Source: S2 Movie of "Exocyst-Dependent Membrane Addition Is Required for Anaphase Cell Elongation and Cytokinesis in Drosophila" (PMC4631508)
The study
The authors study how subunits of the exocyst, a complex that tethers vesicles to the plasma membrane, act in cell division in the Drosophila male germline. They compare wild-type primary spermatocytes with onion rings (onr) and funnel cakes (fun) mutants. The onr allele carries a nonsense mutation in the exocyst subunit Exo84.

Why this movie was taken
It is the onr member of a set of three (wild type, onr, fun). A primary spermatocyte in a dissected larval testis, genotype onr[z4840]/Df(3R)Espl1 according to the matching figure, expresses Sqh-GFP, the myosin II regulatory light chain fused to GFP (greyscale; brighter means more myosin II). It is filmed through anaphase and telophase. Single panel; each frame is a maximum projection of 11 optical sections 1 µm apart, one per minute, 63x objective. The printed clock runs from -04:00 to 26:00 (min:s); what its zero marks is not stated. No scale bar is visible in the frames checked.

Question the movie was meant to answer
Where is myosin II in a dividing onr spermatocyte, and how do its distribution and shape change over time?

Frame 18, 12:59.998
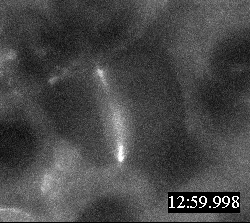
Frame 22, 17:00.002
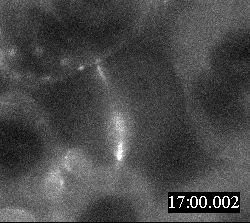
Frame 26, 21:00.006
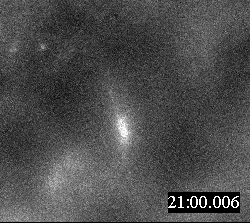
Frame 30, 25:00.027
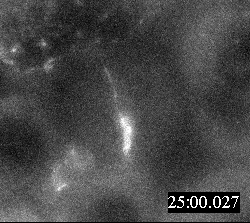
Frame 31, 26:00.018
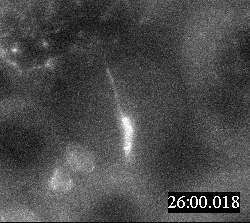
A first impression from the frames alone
The thread could be a one-sided furrow or septum, so the cell might be dividing off-centre rather than failing. Seen: from 22:00 to 26:00 the thread is narrow, sharp and nearly straight, unlike the broad haze that joined the foci early on, and it runs toward the border from the rod. The rod is a little over a third of the starting ring width. Inference: the thread may be a depleted sector of an open ring. It may also be residual myosin on two apposed daughter membranes behind a furrow that cut in from one side, with the rod as the smaller ring. Against the second reading, the dim end stays at the border through 18:00 and no focus is seen sweeping inward. The two readings have opposite consequences: arrest, or slow off-centre closure. The focus change after 18:00 hides the deciding minutes.

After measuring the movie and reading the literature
Thin myosin thread is probably a weakened ring
In one fly sperm-precursor cell that cannot divide properly, a thin myosin line seen late beside a thick myosin rod is real, but it is more likely a thinned-out part of a lopsided, failing division ring, sharpened by a refocus, than a wall cut in from one side.

The deciding test, a membrane marker in the same cell, does not exist in this movie, so open cytoplasm versus septum cannot be settled. Everything below concerns one onr cell.

The thread is real: its contrast in frames 27-31 is 9.74, while parallel lines never exceed 1.37. The rod beside it does not shorten in those five frames.

How the thread arose is less dramatic than the stills suggest. The focal range changes after frame 23 and again after frame 26: the lower ring focus dims and the background blurs, then partly resharpens. The rod was already growing out of focus. Myosin summed across the thread sector is 924, 898 and 737 before, during and after the shift, so the change from haze to thread is largely focus. What precedes the shift, and is therefore biological, is loss from the upper sector (1682 to 773) while the lower arc holds or gains. The upper focus moves in about 12 pixels, then out about 9 as it fades. Against this reading, the bright arc's upper edge does creep inward 8 pixels, and the end-to-end span is shorter after the refocus.

The one wild-type cell also closes off-centre, but a bright end moves in and leaves 5-7% of peak behind; the thread is about 25%. In the one fun cell the top focus fades from 161 to 38 while the bottom persists. Sampled frames of the onr membrane movie show no septum; an automatic version of that test failed its wild-type control and is discarded.

The source's fixed cells help most. Fig 7B shows, in one onr and one fun telophase, anillin as a bright sector on one side with a thin line continuing across a wide, unpinched equator, described only as a large ring. Fig 8 shows an onr late telophase without visible partition. Fig 3A prints this very rod and thread without comment, and the text reports minimal constriction, regression and ring rupture in 8 onr cells. None of 101 onr spermatids was normal.

The best reading is a lopsided, failing ring whose weakened sector appears as a thread (about 80%); the cause of the weakening is untested. A transient septum is not excluded (about 10-12%). The nearest published result I opened is one-sided myosin loss with furrow return after COPII depletion in the same cell type. Little is left as new. Myosin plus a membrane marker through the full depth would settle it.

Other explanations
1) One-sided furrow or septum, rod a smaller off-centre ring: about 12%. FOR: the rod's sharp upper edge; its 8 px inward move; the 1 wild-type cell also closes off-centre (one end s=93 to 22, other near 0-13). AGAINST: in wild type a bright end moves in and leaves 0.05-0.07 of peak behind, versus about 0.25 here; the upper focus retreats; Fig 7B shows a similar line across an unpinched cell; Fig 8 late onr telophase (1 cell) shows no partition in tubulin or Gio; sampled onr membrane frames show none; onr CHVR is flat, n = 11. The wild-type control is imperfect because its daughters round apart.
2) Focus alone, an unchanged ring face brought into range: about 8% as sole cause, very likely as a contributor. AGAINST: depletion began by frames 16-23, before the shift.
3) Bleaching or display scaling: unlikely, since the rod region rises or holds while the upper sector fades in the same frames. Some pixels are saturated (a check counts include the clock), so peak ratios are approximate.

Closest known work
Nearest: PMC11050551 (opened). Sar1/COPII-depleted fly spermatocytes form a myosin light chain-GFP ring, then lose it from one side and the furrow returns. Same cell type, same kind of marker, same one-sided loss; different gene; no thread described in the passages read. What is left as new is only this cell's thread shape in onr, which the source already prints.
PMC4631508 (source, opened): minimal constriction, regression and rupture in onr and fun; lopsided anillin in Fig 7B.
PMC9550178 (opened): cpes spermatocytes, uneven Sqh-GFP ring constriction and detachment from the membrane.
PMC4006750 and PMC5303273 (opened): GOLPH3 and Rab1 mutants, fragmented or unconstricted rings.
PMC12013513 (not opened; abstract): unilateral furrowing in C. elegans, an analogue of the rival.

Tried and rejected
Automatic septum test (connected interior area): the wild-type control leaked and cells merged, so its 'no split' result for onr and fun is discarded. Drift registration locked to fixed pattern or jumped, so positions are not drift-corrected; the two foci moved oppositely in frames 13-23 (lower peak 158 to 155), so a common shift does not explain the retreat. Width fits before frame 24 are unstable and unused. Comparing rod length across frame 23/24 is invalid because the lower focus leaves range. In fun the top-focus pick at frame 34 jumped to the wrong object and is ignored.

